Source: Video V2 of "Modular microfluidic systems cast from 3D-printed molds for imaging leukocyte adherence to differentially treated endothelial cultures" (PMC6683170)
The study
The authors cast PDMS devices from 3D-printed molds. Two human umbilical vein endothelial cell (HUVEC) populations are grown side by side on a glass slide, one treated with the inflammatory cytokine TNFα for 4 h and one untreated; a flow module is then attached, and one suspension of Jurkat cells (a human T cell leukaemia line used as model leukocytes) is perfused over both.

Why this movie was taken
It is a higher-magnification view with shorter time-lapse intervals than the main 5x recordings, to see what the system can show of individual cells. Red is Celltracker red in HUVECs; green is Celltracker green in Jurkat leukocytes. Both are whole-cell dyes, not activity reporters. In the main experiments red was imaged only before and after the leukocyte series, so red here may be a still image (not stated for this movie). Single panel, fluorescence. The treatment of the HUVECs in view, flow direction, frame interval and scale are not given; the main experiments used 4 µl/min.

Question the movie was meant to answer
How do individual leukocytes under flow move and behave over time in relation to the endothelial cells?

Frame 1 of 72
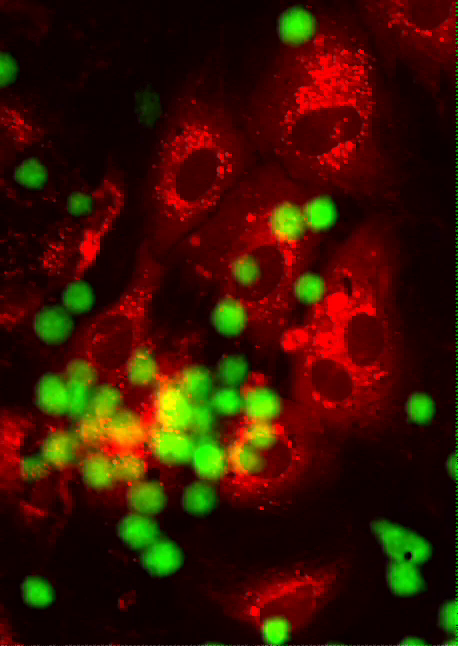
The system is a simplified vessel wall: flat HUVECs on glass, with Jurkat T cells perfused over them as stand-in leukocytes. In inflamed endothelium, TNFα is known to drive NF-κB-dependent expression of E-selectin, VCAM-1 and ICAM-1. Selectins and VCAM-1 slow passing cells, and leukocyte integrins such as VLA-4 and LFA-1 then hold them against shear. The movie asks whether individual Jurkats pass, roll, arrest or crawl, although the treatment of these HUVECs is not stated.

At the start, the HUVECs are well spread, with CellTracker concentrated in perinuclear granules, probably endolysosomal compartments, around dye-poor nuclei. One appears to hold two nuclei, unless two cells overlap. Many Jurkats are already at the surface, mostly round, as expected of suspension cells that have not spread; one near the lower edge of the endothelial patch is elongated, or is two cells pressed together.

The Jurkats are unevenly distributed: some thirty crowd over one endothelial region while neighbouring HUVECs carry few or none. That could reflect a more adhesive endothelial cell, Jurkats capturing one another, or a clump that arrived or settled together. Others lie over weakly labelled areas, which may be dim HUVECs or exposed glass. A single frame cannot separate firm adhesion from slow movement; persistence under flow will.

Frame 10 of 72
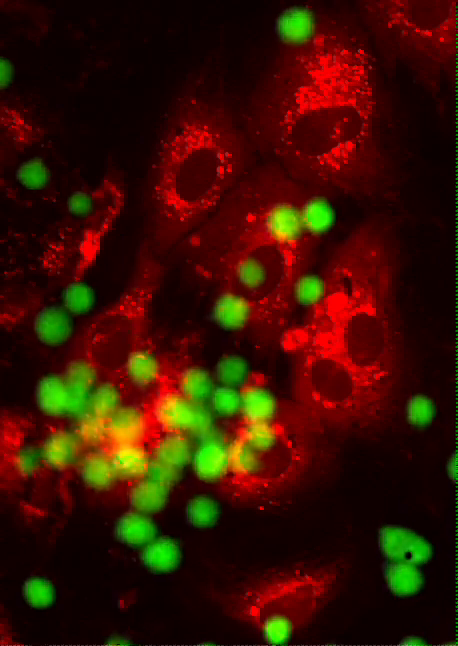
Most Jurkats hold their places, so they are attached firmly enough to resist whatever flow is present, while a few reveal weaker bonds. One dim Jurkat travels toward the crowd at about 2.5 diameters per frame, then in shrinking steps, slowing over a HUVEC beside it, which fits drag, transient bonds or collision; by frame 7 it can no longer be followed with confidence. Its path suggests that flow runs toward the lower edge of the view.

The crowd itself sheds and loosens. At frame 6 one very bright spot dims while a Jurkat just downstream brightens for that frame alone; at frame 7 a blurred Jurkat lies beyond the crowd, and it slows near the lower edge at frame 8. Those first steps, about 2.5 to 3 diameters each, match free travel, so a stacked cell probably came off and passed over its neighbour. A second bright spot dims at frames 8 and 9, where a short string of dimmer cells then lies. Cell-to-cell contacts probably held less well than those to the surface.

A single Jurkat just below the crowd creeps about half a diameter downstream, too slowly for free flow. The tapered cell, one of a touching pair, withdraws its point and shortens by about a tenth, suggesting cortical contraction or release of a tethered tail. The HUVEC image is apparently one still picture, so it can reveal no endothelial response.

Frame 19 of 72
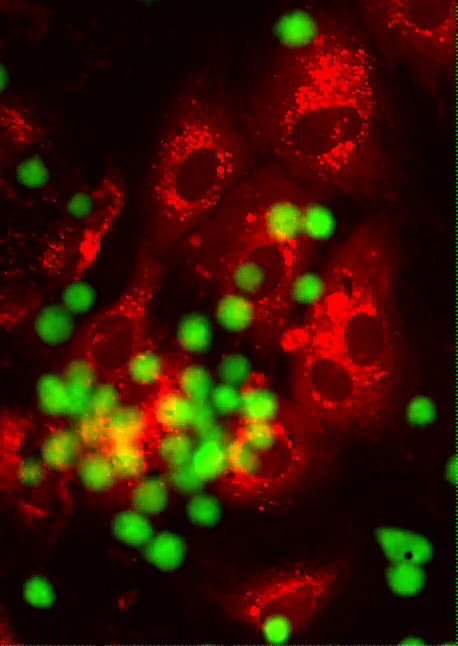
A free-flowing Jurkat is captured, or at least sharply slowed, on its way to the crowd. It enters smeared along its path at frame 15, covers about three cell diameters per frame, and its smear shortens by frame 17. By frame 19 it is round and sharp just upstream of the crowd, having travelled about as far in two frames as previously in one. Its path supports flow toward the lower edge. It probably sank into slower fluid near the wall, then formed bonds with the endothelium or brushed its neighbours; whether it is held needs later frames.

Inside the crowd, one Jurkat from the loosened string shifts downstream by frame 13, then moves back to press against a bright neighbour. Drag would not return it upstream, so cell-to-cell adhesion or crawling probably did.

The tapered Jurkat extends its point again, so its earlier rounding was temporary, suggesting active cortical remodelling more than final tail release. Most others remain attached.

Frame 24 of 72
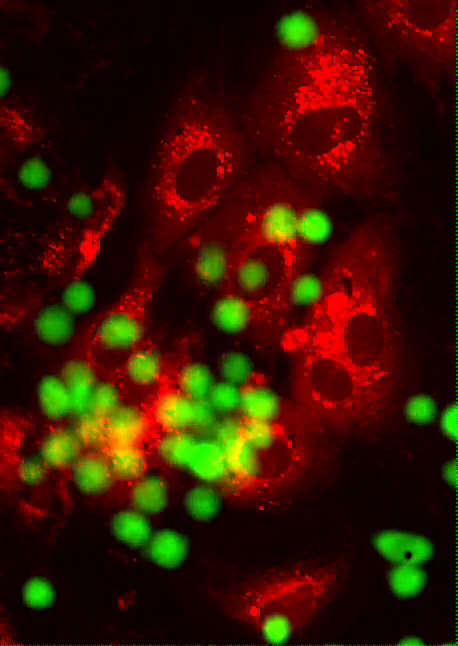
The Jurkat that had just slowed upstream of the crowd was not firmly arrested. It creeps on by about half a diameter, touches the first crowd cell at frame 22, then is lost among brighter, overlapping cells at frame 23. So "captured" in my last note was too strong: weak, short-lived bonds, or rolling, probably held it back until it joined or slid over the crowd.

Two more Jurkats arrive blurred and elongated along their paths, moving toward the lower edge, which strengthens the inferred flow direction. The first covers about two and a half diameters per frame, then two, then just over one as it crosses a HUVEC next to the crowd, becoming sharper and brighter. That fits sinking toward the wall and forming tethers with the endothelium. The second slows less and is still moving.

Most attached Jurkats hold. Within the crowd, cells rearrange around the brightest one, while the tapered Jurkat blunts its point again, supporting continued cortical remodelling.

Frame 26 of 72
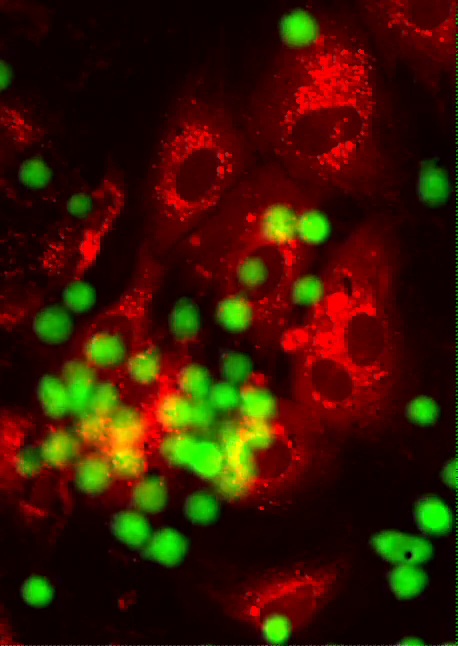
The two Jurkats that arrived last now behave differently, suggesting that bond number, not just slow fluid near the wall, decides who stops. The first slips about half a diameter further across the HUVEC beside the crowd, then holds its place from frame 25 to 26. This looks like arrest, probably with integrins such as VLA-4 taking over from transient tethers, though one still interval is not proof of firm adhesion. The second keeps travelling at nearly one diameter per frame past attached neighbours, which fits rolling or slow near-wall drift.

Two more Jurkats are moving. A dim, stretched one enters over weakly labelled surface at about two and a half diameters per frame. A bright one moves in from the edge, passes an attached cell and reaches the tapered pair without slowing, so it has not yet been captured.

At the crowd's downstream margin a Jurkat becomes more exposed, probably pushed or dragged from the overlapping cells. Most others hold.

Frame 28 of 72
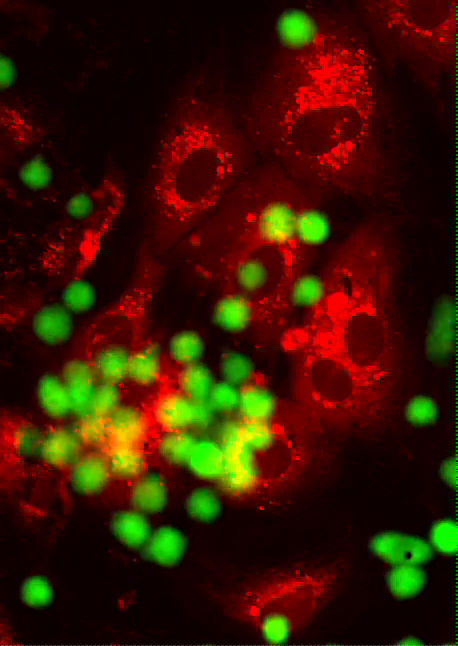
The two Jurkats nearing the crowd swap roles. The one that seemed arrested on the neighbouring HUVEC slips again, slowly and then faster, about half a diameter in total, until it meets a crowd cell. My earlier reading of arrest was premature; its bonds were probably few or still turning over. The second moves nearly one diameter by frame 27, then stops at the crowd's upstream margin, becoming rounder and brighter. Attached Jurkats may halt newcomers by blocking or binding them, as well as the endothelium.

The bright Jurkat reaching the tapered pair is deflected around it, then almost stops beside it. The stretched one over weakly labelled surface advances about one diameter, then nearly three, dimming, as if a brief contact failed and it rose into faster fluid, if it is the same cell.

A dim Jurkat at the crowd's outer edge shifts over half a diameter upstream. Drag cannot explain this; crawling or pulling by its neighbour might.

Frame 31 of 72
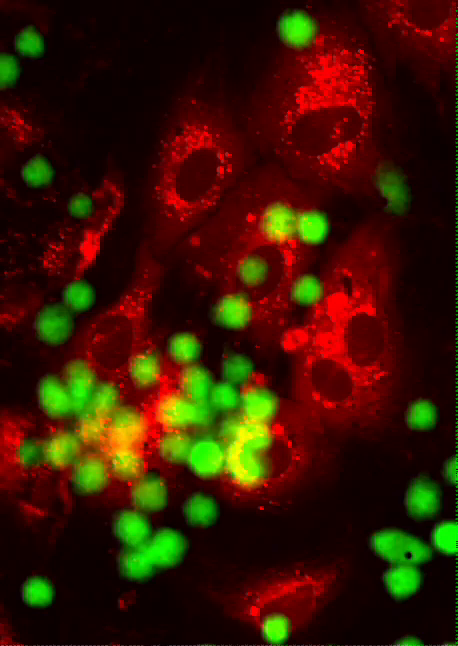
Contact with the crowd can be undone. A Jurkat at its upstream margin, probably one of the recent arrivals, breaks free. By frame 29 that site is empty and the crowd's centre is brighter, as if the cell were sliding over its neighbours. In frame 30 a dim Jurkat appears against the downstream pair, and by frame 31 it is sharper and still there. If this is the same cell, it lost weak bonds, crossed the crowd in fast fluid and was caught in the pair's sheltered wake. Jurkat-to-Jurkat contact could therefore extend the crowd downstream.

The stretched Jurkat over weakly labelled surface becomes rounder and brighter, so it probably sank again. It skirts an attached Jurkat but keeps moving at 1.5 to 2 diameters per frame, without capture. Two more enter: one slows to under a diameter, while the other travels nearly three.

The dim Jurkat at the crowd's edge swings back downstream, making flexible tethering likelier than the directed crawling I suggested.

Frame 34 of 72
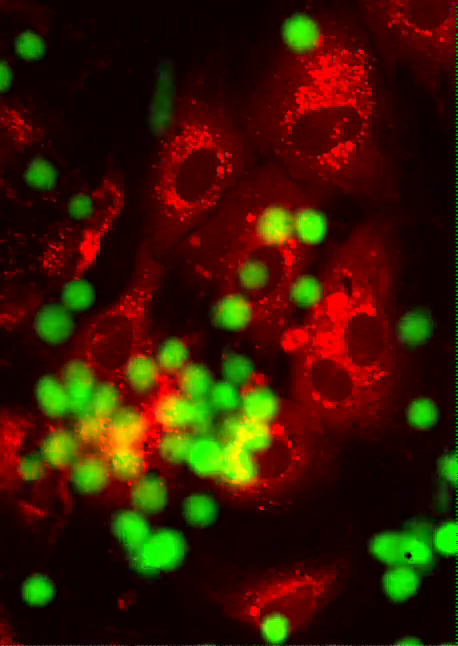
Stopping against an attached neighbour proves temporary again, now away from the crowd. The once-stretched Jurkat drops from half a diameter per frame to almost none at the tapered pair's upstream edge. By frame 34 its site is empty and the pair carries a brighter, overlapping cell with a blurred outline, so it probably slid onto the pair as weak contacts yielded to drag, rather than spreading on the surface. This qualifies my earlier "without capture": it was briefly held.

By contrast, the newcomer that had slowed over weakly labelled surface shifts only slightly through frame 34, with no attached Jurkat touching it. This is capture so far, and it happens where no HUVEC is clearly labelled, so a dim HUVEC or the substrate itself may be holding it.

The Jurkat skirting the binucleate-looking HUVEC keeps a fairly steady 1.5 diameters or so per frame, suggesting near-wall drift with few lasting bonds. Another dim, stretched one enters, covering about 2.5 diameters.

Below the crowd, the recently caught cell becomes overlapped by its bright neighbour, so that cluster compacts but persists. The crowd's uppermost Jurkat creeps about a third of a diameter toward its neighbour, while the dim edge cell swings another half diameter downstream, supporting a loose tether.

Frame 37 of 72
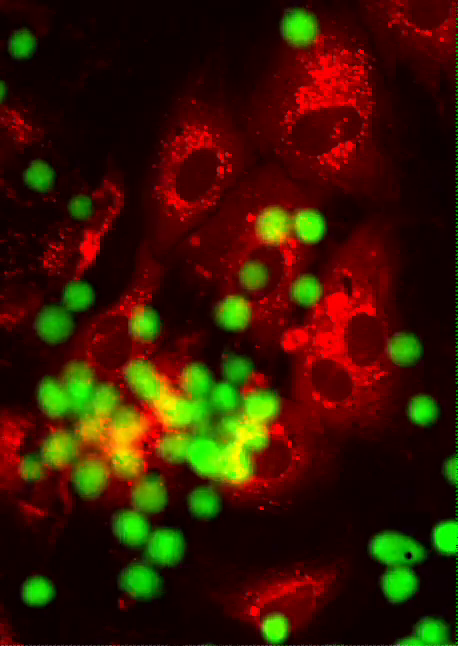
Jurkat stacks come apart again, so cell-on-cell contact here delays cells more than it anchors them. Below the crowd, the overlapped Jurkat emerges from its bright neighbour at frame 35 and rolls or slides free downstream, moving only a fraction of a diameter per frame and barely at all by frame 37. Its cluster therefore strings out, correcting my reading that it compacts. The cell riding the tapered pair is gone by frame 35; a blurred Jurkat that appears downstream and then settles may be that cell, or another arriving in the flow.

The crowd's uppermost Jurkat holds until frame 35, then shifts about a diameter onto a brighter neighbour, as if its few surface bonds failed.

The endothelium may still brake newcomers: the stretched Jurkat slows from over three diameters per frame to about two, then nearer one, becoming round over the HUVEC beside the crowd. Another drifts half a diameter to the binucleate-looking HUVEC's margin and nearly stops, perhaps newly bonded.

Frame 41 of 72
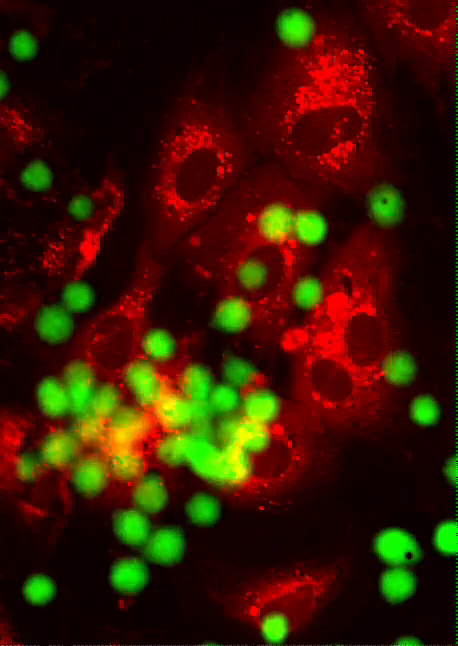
Jurkats keep braking near the endothelium, but most of this slowing is still slip rather than lasting arrest. The newcomer over the HUVEC beside the crowd moves just over half a diameter by frame 38, touches the crowd's upstream margin and pauses. It then steps sideways along it by frame 40 and stops again, so neighbours now probably block or bind it. The Jurkat at the binucleate-looking HUVEC's margin was not stopped: it creeps about half a diameter over four frames, far slower than the drifting cells, which fits bonds turning over under drag.

Another Jurkat enters as a faint smear at frame 39, covers about three diameters, then just over two, becoming round as it sinks or slows.

Below the tapered pair, the Jurkat I described as settling has gone by frame 38, so its hold was brief. In contrast, the cell freed below the crowd swings sideways and slightly upstream, suggesting a tether. Within the crowd, the brightest cell's signal spreads downstream, probably as stacked cells slide apart. The tapered Jurkat rounds up once more.

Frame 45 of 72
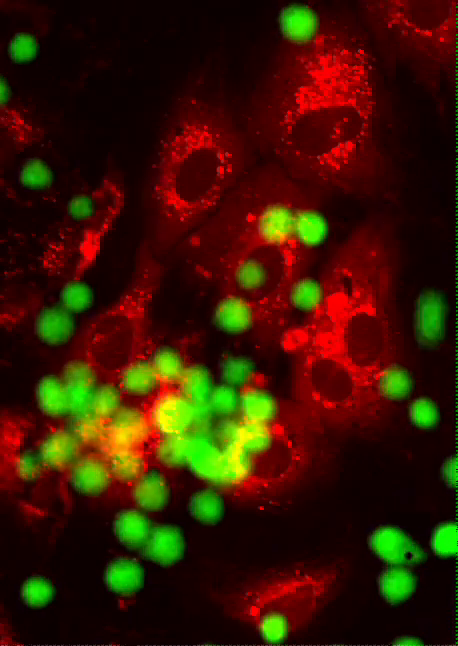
A newcomer is braked almost to a halt and then released, showing how weak its hold was. The Jurkat that had just entered advances about two thirds of a diameter by frame 42 and barely moves by frame 43, becoming brighter and sharper beside the upstream tip of the binucleate-looking HUVEC, where endothelial label is faint. It then slips sideways off that place, moving about one diameter, then two, dim and smeared again by frame 45. Probably a few bonds to a thin endothelial margin, or to exposed substrate, failed under drag. It touched no attached neighbour, so the surface or slow near-wall fluid must have braked it.

At the crowd's upstream margin, the Jurkat that had paused was not firmly blocked: it creeps about half a diameter and wedges between neighbours. Beside it, an overlapping Jurkat appears to slide downstream by frame 43, brightening the cell it joins.

The Jurkat creeping at the binucleate-looking HUVEC's margin slows but does not stop. The tapered Jurkat becomes pointed again, but at the opposite, downstream end, while most of its dye lies in the rounded upstream end. Its cell body has probably shifted within it, although one cell sliding over another would look similar.

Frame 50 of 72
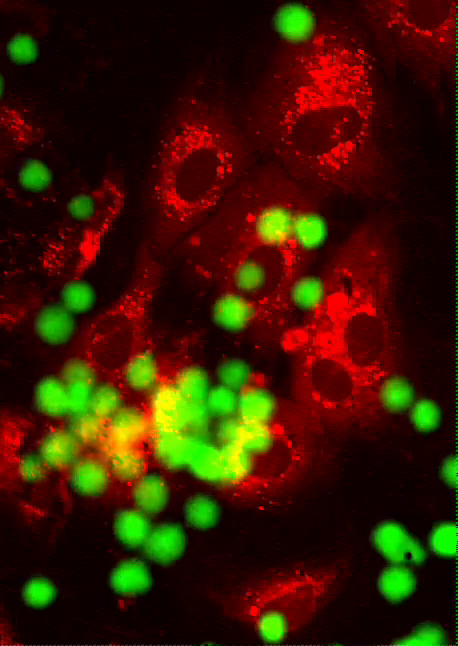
The Jurkat released from the binucleate-looking HUVEC keeps meeting attached cells without being held. It rounds and brightens against an attached Jurkat at frame 46, then is deflected around it at about 1.5 diameters per frame. After brushing another, it runs roughly 3.5 diameters as a dim smear by frame 49, probably lifted into faster fluid. By frame 50 a bright Jurkat, probably the same one, overlaps an attached cell farther downstream. Collisions slow it, but adhesion between Jurkats looks too weak or brief to keep it.

At the crowd's upstream margin, wedging proves temporary too. The newcomer's site is empty by frame 46 and the brightest neighbour downstream becomes brighter and broader, so it probably slid onto that cell as its surface bonds failed.

The Jurkat at the binucleate-looking HUVEC's margin creeps another third of a diameter, consistent with bond turnover under drag. The tapered Jurkat blunts again, and most others remain attached.

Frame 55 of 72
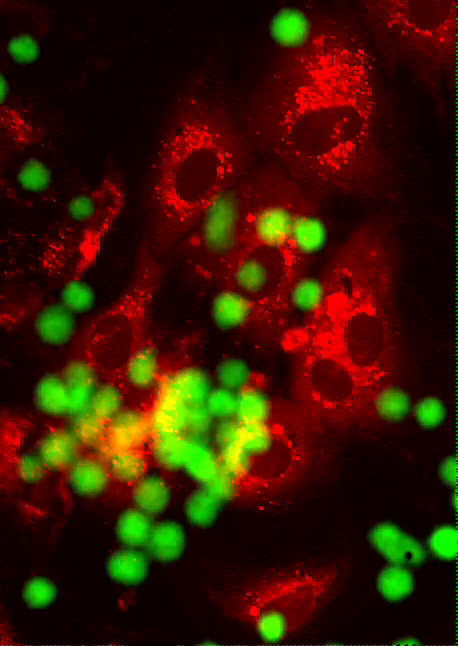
Attached Jurkats at the crowd's downstream side pull against the flow, so some motion here is active or spring-like, not drag. A dim Jurkat just below the crowd moves upstream almost half a diameter by frame 52 and meets the crowd's lower tip, then drifts partly back by frame 55. As it drifts back, another Jurkat emerges from the overlapping cells between them, so the contact has probably drawn the neighbour out. The lowest cell of the cluster below the crowd also edges about a quarter diameter upstream. Contracting membrane tethers or crawling could do this; a whole-cell dye cannot distinguish them.

The traveller overlapping a cell at the lower edge is gone by frame 51, confirming that such contacts are brief. Another Jurkat enters as a faint smear at frame 53, covers about three diameters, then somewhat less, and brightens as it nears the attached upstream pair. It has not been captured.

The Jurkat at the binucleate-looking HUVEC's margin creeps a further quarter diameter. Most others hold.

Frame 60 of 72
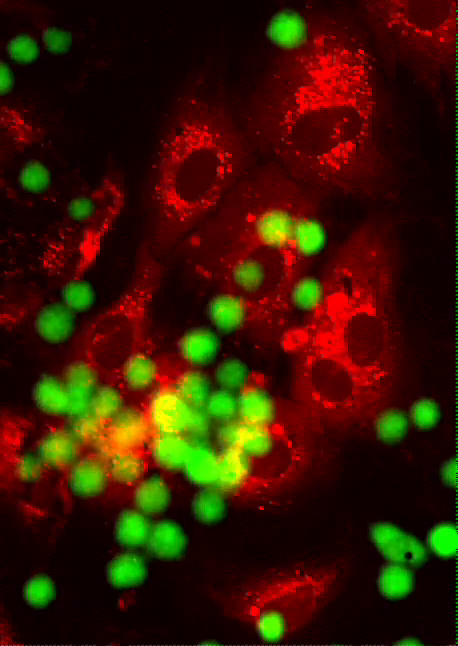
The newcomer brakes without touching the crowd, so collision alone does not explain its slowing. It slips past the attached cells beside its path at about 1.5 diameters per frame, then about one, becoming round and brighter. From frame 58 it almost stops just upstream of the crowd, edging sideways about a third of a diameter, then less. New tethers to the endothelium are probably accumulating, though earlier arrests failed. Nearby attached cells could help without bonding: in a flow-chamber model, drag on a cell fell as it approached an adherent one (PMC3281875). A small, dim Jurkat entering over weakly labelled surface at frame 57 moves one diameter and also nearly stops, close to an attached Jurkat, so a well-labelled HUVEC body is not needed for braking.

Below the crowd, the Jurkat that had emerged from the overlap retracts upstream by frame 59, and its neighbour brightens; this recoil fits an elastic tether or contraction. At frame 60 a stacked Jurkat in the crowd probably shifts, dimming one site and brightening another.

The Jurkat at the binucleate-looking HUVEC's margin creeps over half a diameter, faster than before, so its bonds may be weakening.

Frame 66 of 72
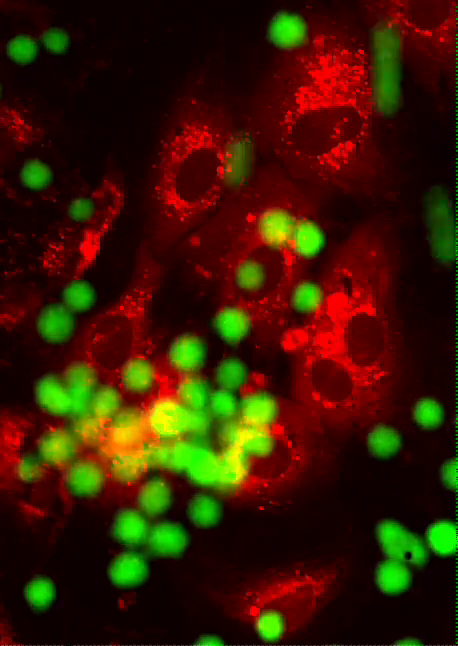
The newcomer just upstream of the crowd keeps its place until frame 65, then jerks sideways about a third of a diameter at frame 66, as if one attachment suddenly gave way. Rolling neutrophils are known to make such jumps when a load-bearing tether breaks (PMC4928115), though theirs run downstream and no tether can be seen here. The neighbour upstream of it, attached since the start, creeps about a third of a diameter downstream over the same six frames, so even a long-held Jurkat's bonds probably break and re-form under drag. The Jurkat at the binucleate-looking HUVEC's margin takes its largest step of this interval by frame 61 and then slows, so the weakening I suggested was temporary.

Inside the crowd, overlapping Jurkats separate by frame 63: the brightest cell stands apart and the site below it dims. A stacked cell probably slid away or was shed, though none can be followed leaving.

Three more Jurkats arrive from frame 64. One speeds up from about 1.5 to 2.5 diameters per frame after passing the attached upstream cell, perhaps leaving its sheltered wake or losing a brief contact. The others are longer smears, one covering over three diameters per frame, probably higher in the flow and out of tethering reach.

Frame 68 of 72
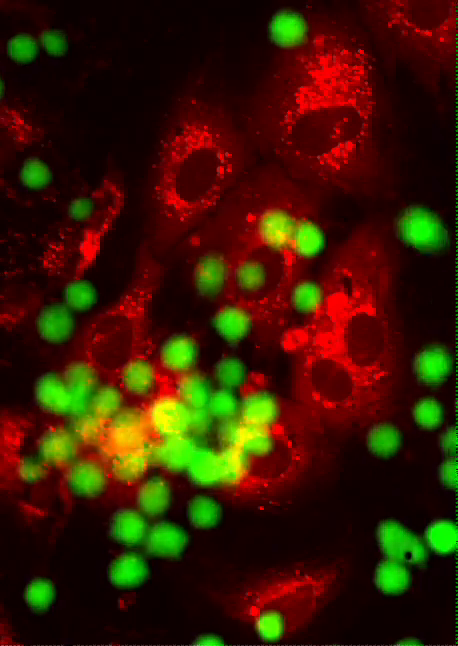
All three incoming Jurkats brake, including the two long smears, so I was premature in placing those out of tethering reach. The one nearest the labelled HUVECs goes from about 2 diameters per frame to just over 1, drawing level with an attached Jurkat without clearly touching it. Over weakly labelled surface, another drops from about 3 to 1.5 while veering sideways, and the edge traveller drops from about 2.5 to just over 1, stopping short of an attached neighbour. All three become rounder; the latter two also brighten clearly.

Sinking toward the wall plus new tethers could explain each case. However, three separated cells losing about half their speed in the same interval also fits a brief fall in flow, so this braking is weaker evidence for endothelial bonds.

A Jurkat at the crowd's upstream margin edges sideways about a quarter diameter, consistent with bond turnover. The cell at the binucleate-looking HUVEC's margin now holds, and most others remain attached.

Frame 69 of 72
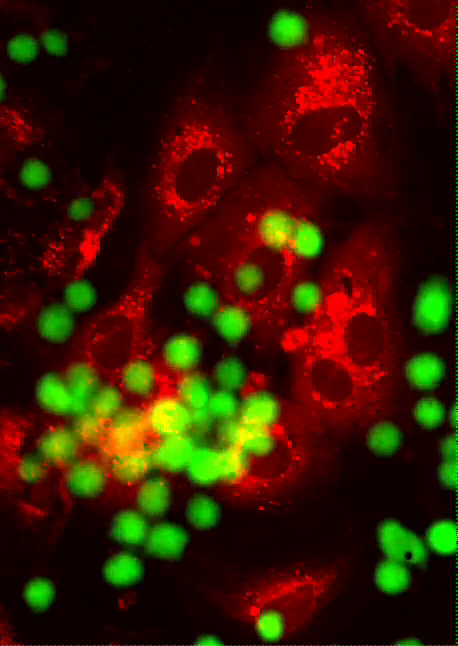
The three newcomers now part ways, which points to local contacts rather than a lasting fall in flow. The one over weakly labelled surface speeds up again, from about 1.5 to 2 diameters per frame, and is stretched along its path, as if it had few bonds or they failed.

The edge traveller instead shifts only about a quarter diameter and nearly stops just upstream of an attached Jurkat. The one among the labelled HUVECs slows further, to about three quarters of a diameter, and reaches the upstream flank of an attached neighbour. Endothelial tethers, obstruction by the neighbour, or both could be holding these two; the many brief stops so far argue against calling either arrested.

A short dip in flow could still have contributed to the earlier shared slowing, but restored flow alone would not keep two cells slow while releasing the third. Most attached Jurkats hold, including the tapered one; the upstream-margin cell edges only slightly sideways.

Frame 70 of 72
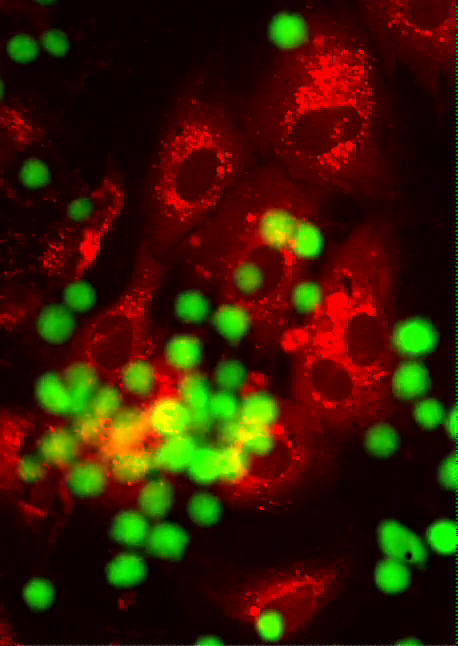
Stops against attached neighbours again prove leaky. The Jurkat I described as speeding up over weakly labelled surface now moves only about one diameter, down from two, becoming round and brighter as it draws up just behind the edge traveller that had nearly stopped. The edge traveller slips sideways around its attached neighbour, by about half a diameter, instead of being pinned, while the neighbour hardly moves. Contact is therefore deflecting Jurkats along the surface, and a few short-lived bonds to the endothelium or to each other probably add drag. Shelter in the leading cell's wake could also slow the follower.

The newcomer among the labelled HUVECs keeps braking: it moves only about a third of a diameter, down from three quarters, and passes its attached neighbour without being deflected fast downstream. More tethers probably hold it now, although shelter between attached Jurkats could also reduce its drag.

A further dim Jurkat, which had drifted up against an attached cell at the very edge of the view, is no longer distinct, so it may have slid onto that cell or passed out of sight. Most of the crowd holds.

